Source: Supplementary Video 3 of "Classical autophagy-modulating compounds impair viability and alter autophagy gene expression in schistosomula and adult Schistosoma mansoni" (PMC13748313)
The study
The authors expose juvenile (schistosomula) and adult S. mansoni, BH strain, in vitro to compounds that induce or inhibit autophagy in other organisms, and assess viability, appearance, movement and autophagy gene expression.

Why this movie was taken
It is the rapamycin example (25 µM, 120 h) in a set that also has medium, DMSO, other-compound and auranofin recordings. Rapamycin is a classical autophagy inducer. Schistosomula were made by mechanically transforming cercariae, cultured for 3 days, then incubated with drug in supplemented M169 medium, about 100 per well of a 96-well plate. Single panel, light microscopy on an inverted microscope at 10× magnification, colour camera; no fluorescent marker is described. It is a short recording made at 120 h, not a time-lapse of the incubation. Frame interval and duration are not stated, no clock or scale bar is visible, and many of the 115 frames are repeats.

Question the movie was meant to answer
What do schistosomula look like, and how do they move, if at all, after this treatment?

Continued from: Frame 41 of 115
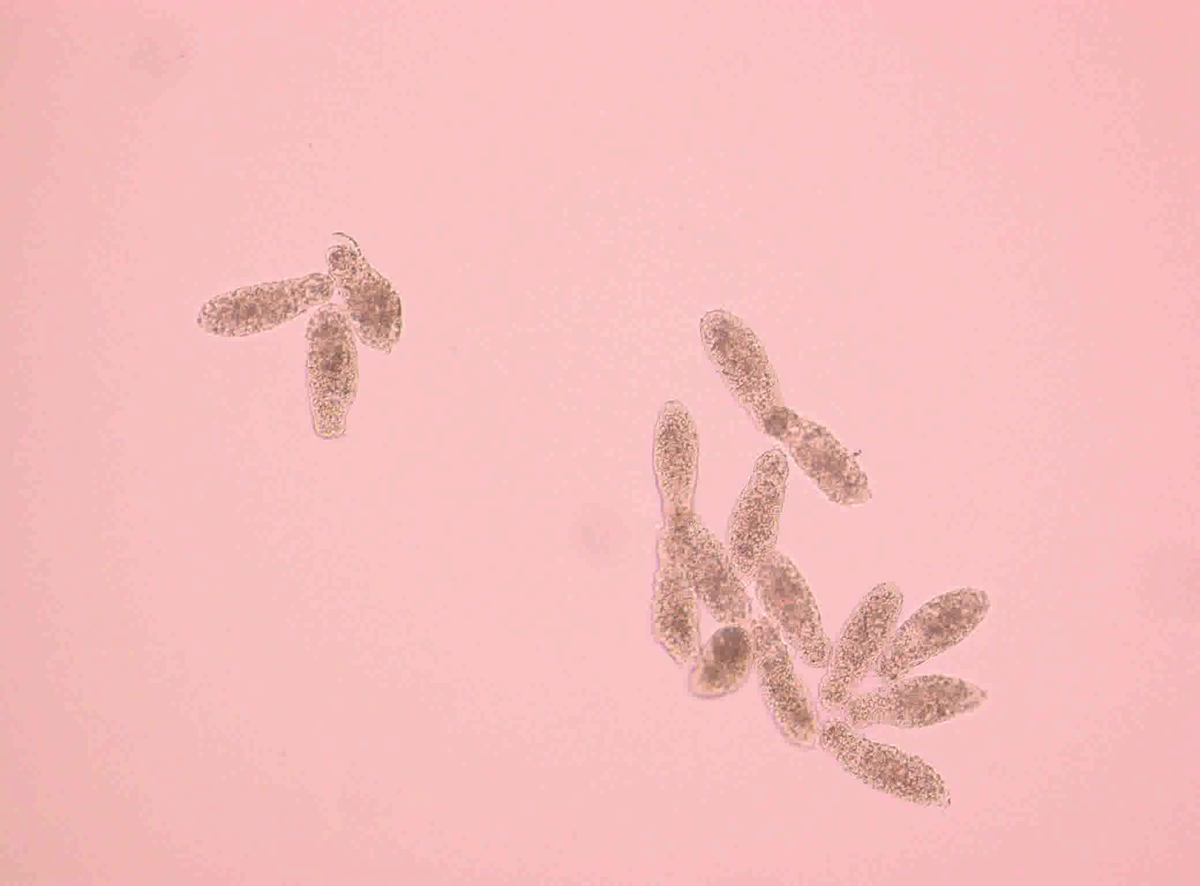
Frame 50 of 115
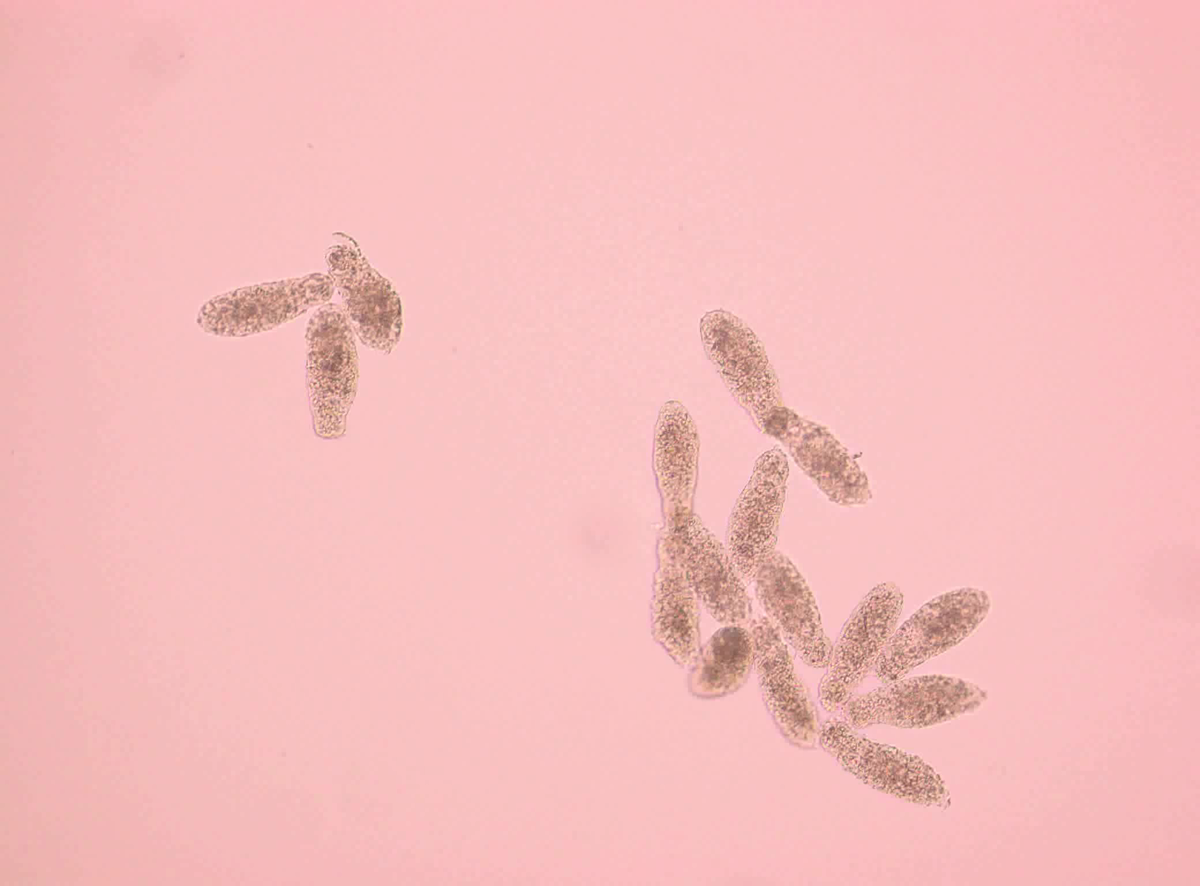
The schistosomula did not visibly change over these nine frames: all sixteen keep their length, curvature and contacts, and the folded worm neither opens nor tightens. Suppressed motility is still the best description, with paralysis, death and rest not separable.

The body contents show as many small, rounded, refractile granules that extend close to the tegument in most worms. They could be lipid droplets, vacuoles or degenerating cells. Rapamycin-driven autophagy might add vacuoles, but showing that would need a marker or electron microscopy. In other cultured schistosomula, healthy worms have a clear interior while dead ones are massively granular [PMC6375649], so this texture points toward damage of some kind. The larger dark patches stay where they were in each body, so there is no sign of bulk movement of the contents. The thin, curved strand at one end of a worm in the three-worm group also holds its shape; it may be lifted tegument or attached debris, and it is not visibly peeling further.

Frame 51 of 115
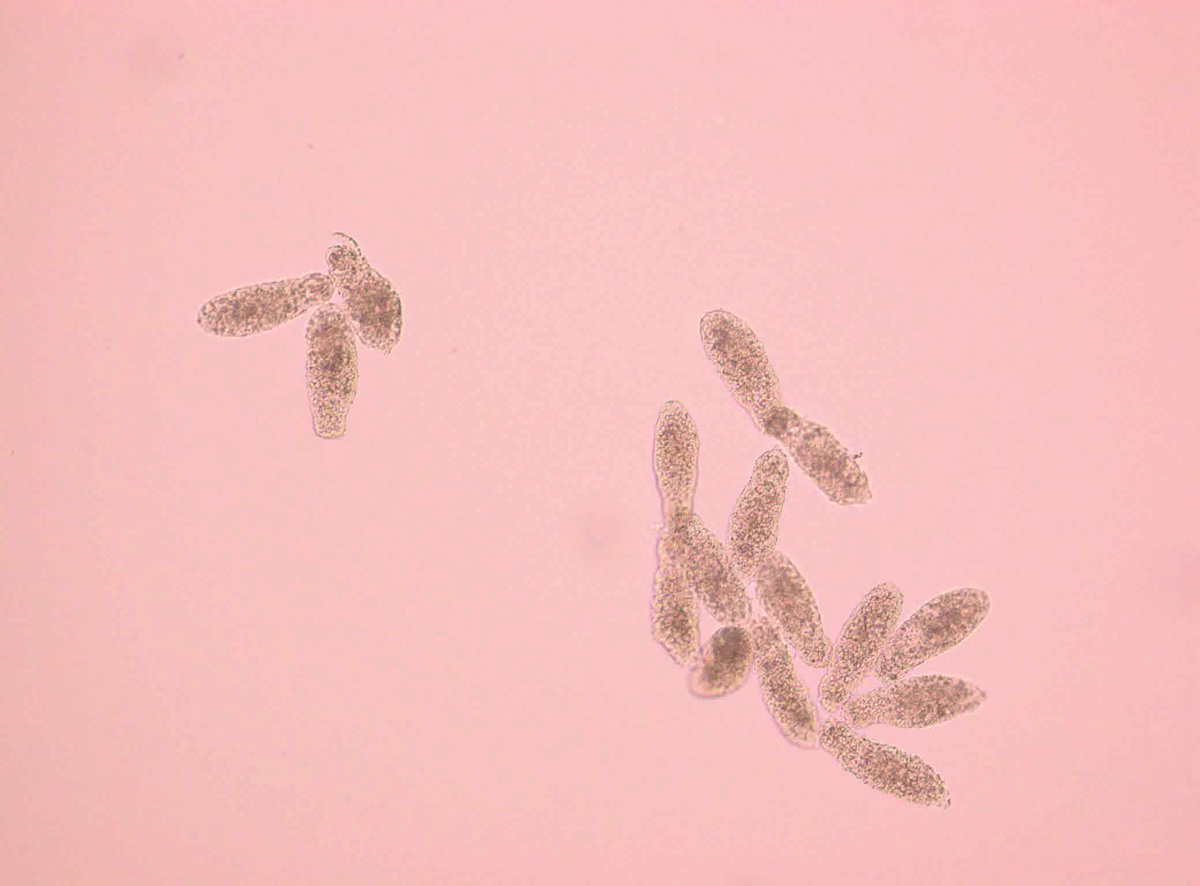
The schistosomula did not visibly change over this single-frame step. All sixteen keep their length, curvature and contacts, so suppressed motility remains the best description, with paralysis, death and rest still not separable. The slight change in granule texture comes with a change in the empty medium, so it is compression and not vacuoles forming or contents moving.

One worm of the three-worm group has a narrowed, squared-off free end that neither extends nor withdraws. Its margin is smooth and continuous, so this is more likely a partly drawn-in body end or sucker region than torn tegument, though the end cannot be identified as head or tail at this magnification. If it is drawn in, the narrowing may record an earlier local contraction that has not relaxed, so muscle state may differ along a body and "slack" need not describe every worm throughout. No granules spill from that end, which fits an intact surface there but does not show that the worm is alive.

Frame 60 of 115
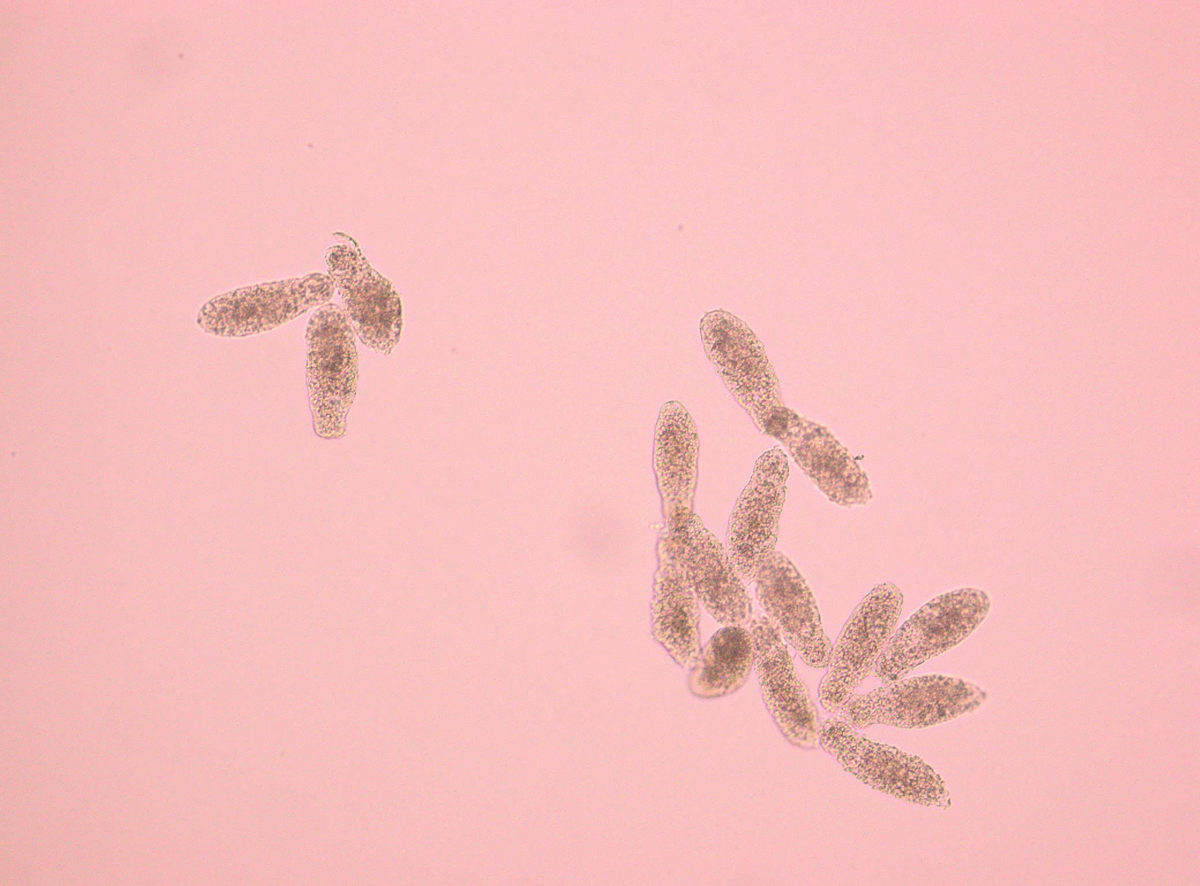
The schistosomula did not visibly change over these nine frames. All sixteen hold their length, curvature and contacts, and neither worm of the end-to-end pair bends or pulls away, so suppressed motility remains the best description, with paralysis, death and rest still not separable. The granules look crisper in the last frame, but so does the empty medium, so this is image quality and not new vacuoles.

The clearer view shows that the dense, folded worm differs inside as well as in posture. Its dark contents are gathered to one side, leaving a pale, granule-poor border along the other, whereas granules fill most neighbours nearly to the margin. Contraction or shrinkage of the inner tissue could have drawn the contents away from the body wall, or the tegument could have lifted or swollen there; a bent body partly out of focus might look similar. The border does not widen, so whatever made it is not visibly advancing.

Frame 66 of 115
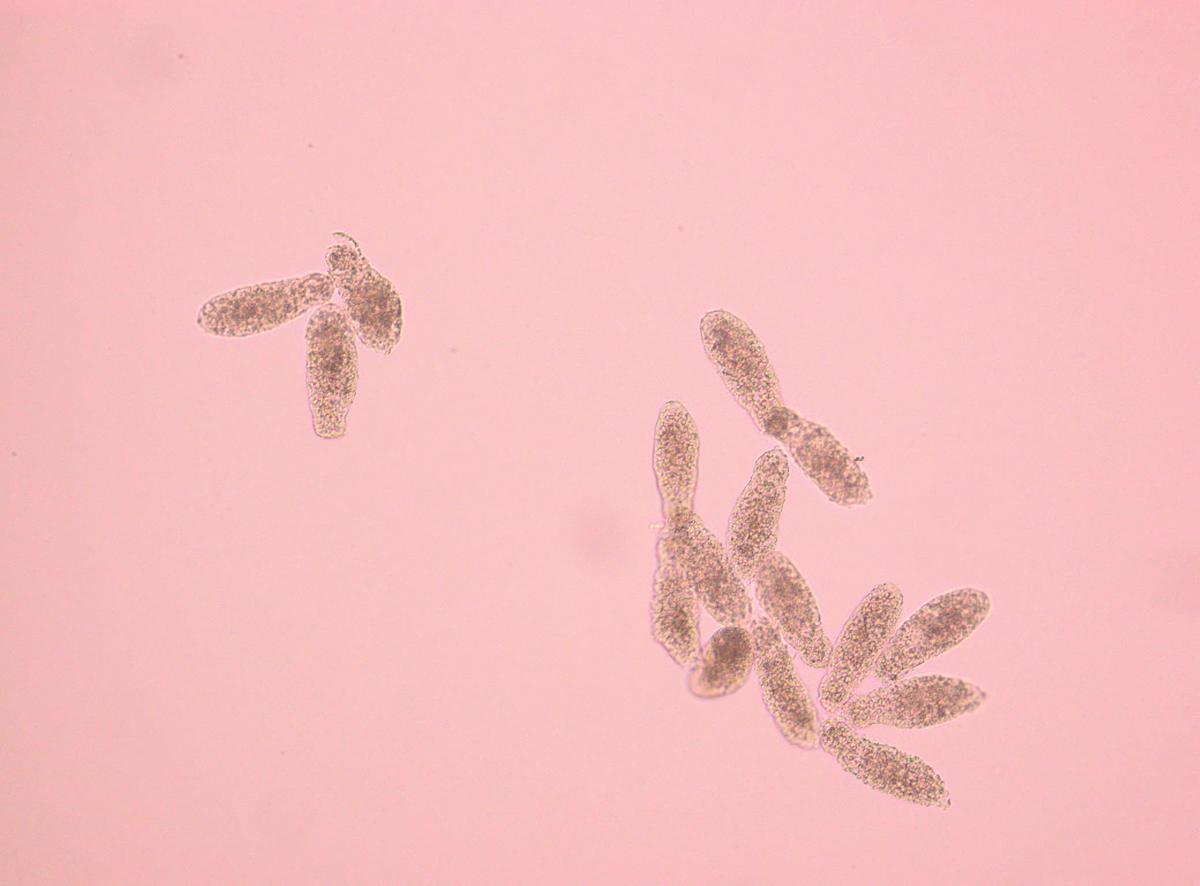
The schistosomula did not visibly change over these six frames. All sixteen hold their length, curvature and contacts, and the squared-off end in the three-worm group neither extends nor draws in further. The pale border of the folded worm also keeps its width, so neither contraction of the inner tissue nor swelling of the tegument is visibly progressing there.

"Suppressed motility" is a fair description. In this study's medium and DMSO recordings, most worms bend, stretch and shorten within tens of frames, so if those were filmed at a similar rate, the stillness here is not how cultured schistosomula of this age normally behave. If rapamycin is responsible, an indirect route is plausible, with prolonged TORC1 inhibition limiting protein synthesis and tissue maintenance until muscle or nerve fails. At 25 µM, far above the nanomolar doses that inhibit TORC1 in mammalian cells, off-target toxicity is also possible. Stillness alone cannot separate these routes, or tell paralysis from death.

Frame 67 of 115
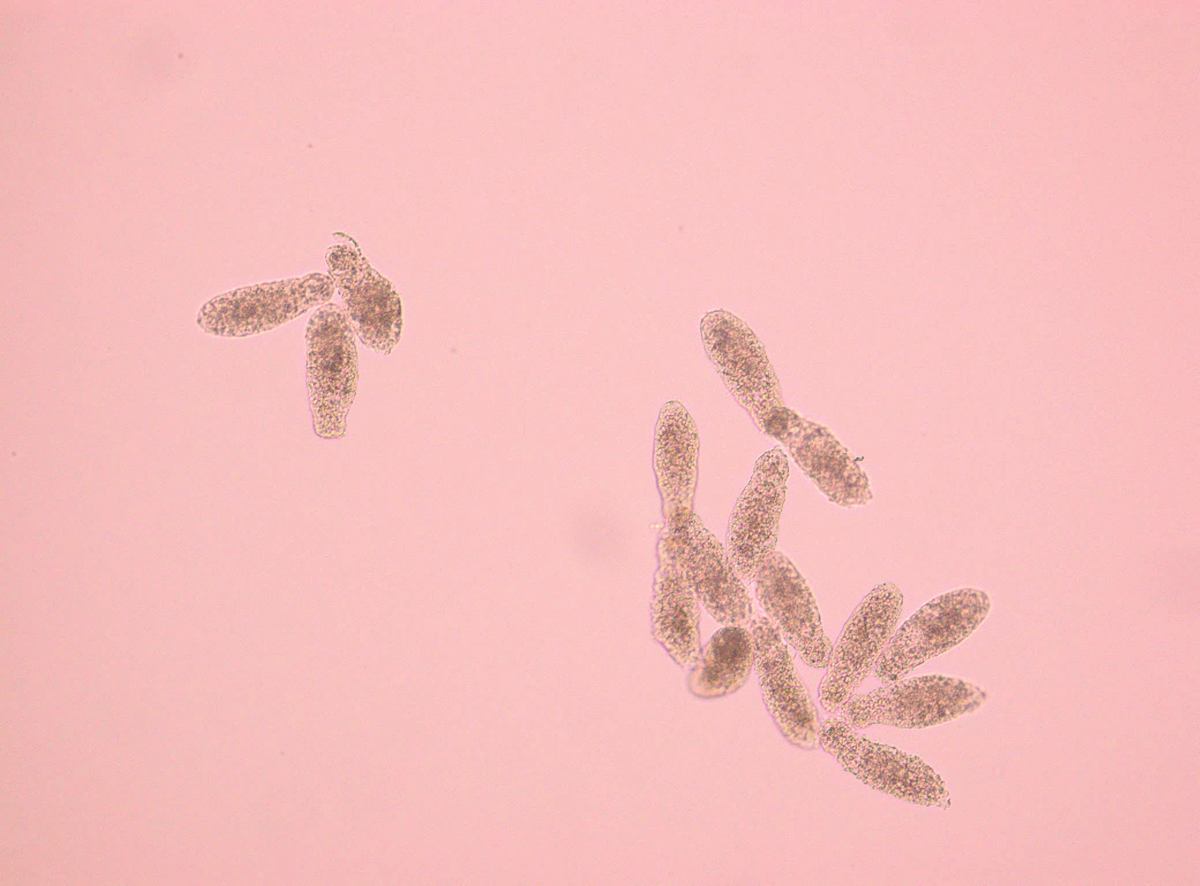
The schistosomula did not visibly change over this single-frame step: all sixteen keep their length, curvature and contacts. In the three-worm group, the rounded, knob-like end of the worm beside the curved strand neither extends nor pulls back, and the strand itself stays put. The slightly different granule texture is matched by a change in the empty medium, so it is compression and not vacuoles forming.

That knob has its own rounded rim and a shallow notch on one flank, but the body behind it widens steadily, so there is no clear neck to suggest a ring of contracted circular muscle. A body end folded over or curled, a swollen end or a sucker region could each give this outline, and the held shape does not separate them. The strand runs into the opposite flank of the same worm, which makes lifted tegument somewhat more likely than debris. No detectable movement remains the finding, and one frame cannot tell paralysis from death or rest.

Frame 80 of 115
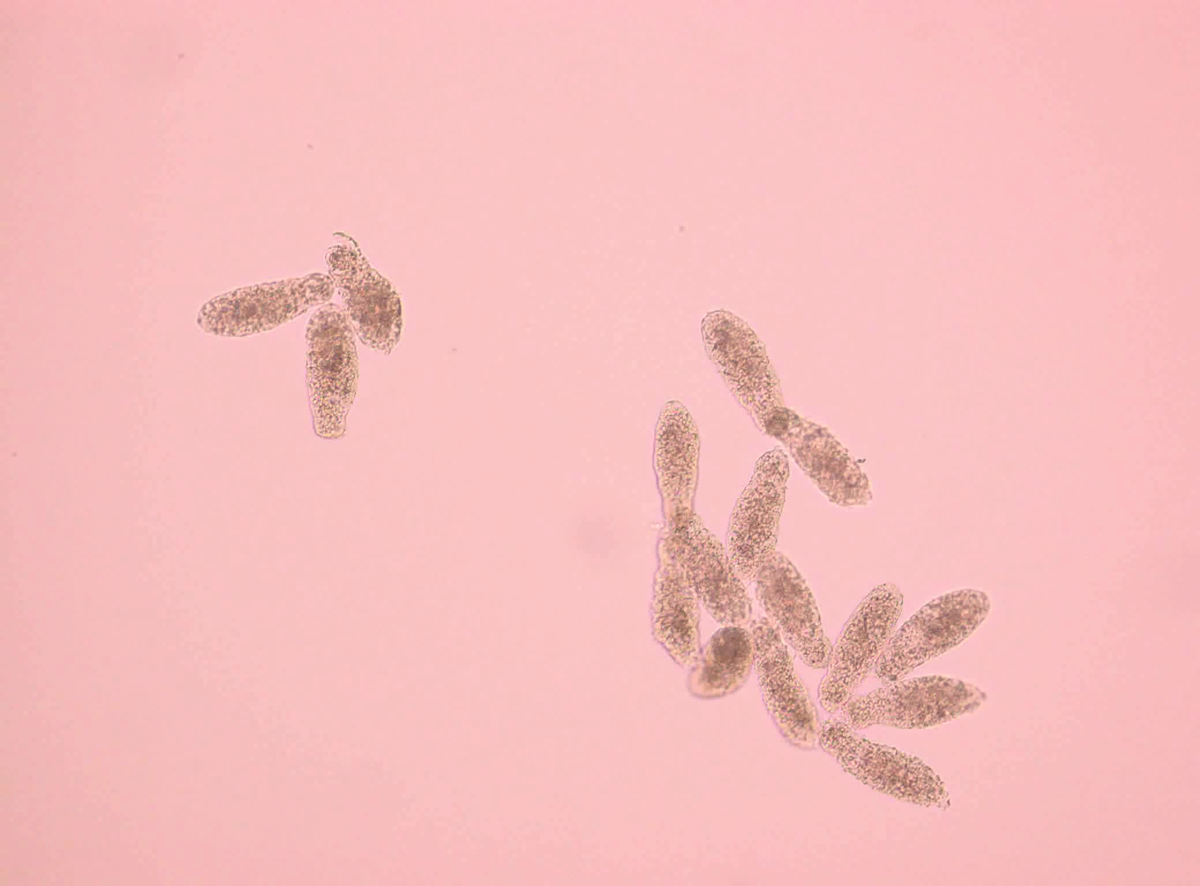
The schistosomula did not visibly contract over these thirteen frames. All sixteen keep their length, curvature and contacts, and the blunt and ragged ends of the fan of four neither probe nor withdraw. The larger group turns slightly as a single unit, carrying its outer ends by less than a hundredth of a worm length, so this is passive drift of joined bodies rather than muscle work. No detectable active movement therefore remains the finding, with paralysis and death still not separable. The granules look softer in the last frame, but so does the empty medium, so this is compression and not vacuoles clearing. The dark tag slides a little further along the flank of one of the pair without deforming it, as a loose particle would.

The body form they hold may say something about development. In the host, schistosomula about a week old pass through the lungs and become long and slender, and cultured ones also do so [PMC6375649]. In this study's medium and DMSO recordings many worms are slender and stretch well beyond the length seen here, whereas these are stout and club-like. Prolonged TORC1 inhibition could slow such remodelling, but dead or partly contracted bodies may also look stout.

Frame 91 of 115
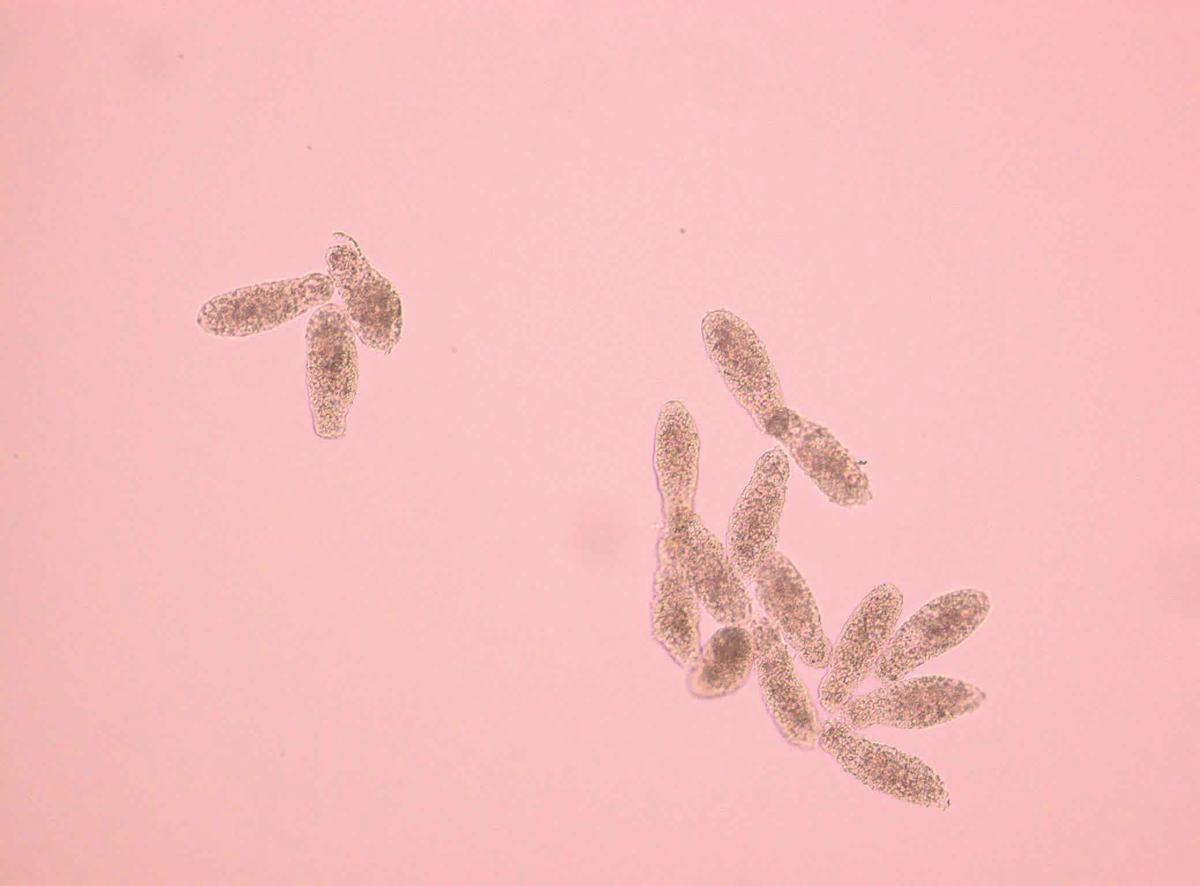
The schistosomula did not visibly change over these eleven frames: all sixteen keep their length, curvature and contacts, and the squared-off end in the three-worm group neither extends nor withdraws. No detectable movement remains the finding. The tag beside one of the pair looks darker because the image sharpens, and it has slid slightly further toward that worm's free end while the flank keeps its outline, so it is a loose particle and not peeling tegument. The medium beside the worms gains no granules or fragments, so there is no visible sign of shedding or leakage.

The stillness is shared by all sixteen worms, although their postures and margins differ. Independently active worms would be unlikely to pause together for long, and most worms in this study's medium and DMSO recordings flex within a similar number of frames, so a shared effect of the treatment is more plausible than chance rest. It still does not reveal whether the worms are alive: a membrane-integrity dye or an ATP assay could help separate living but immobile worms from dead ones.

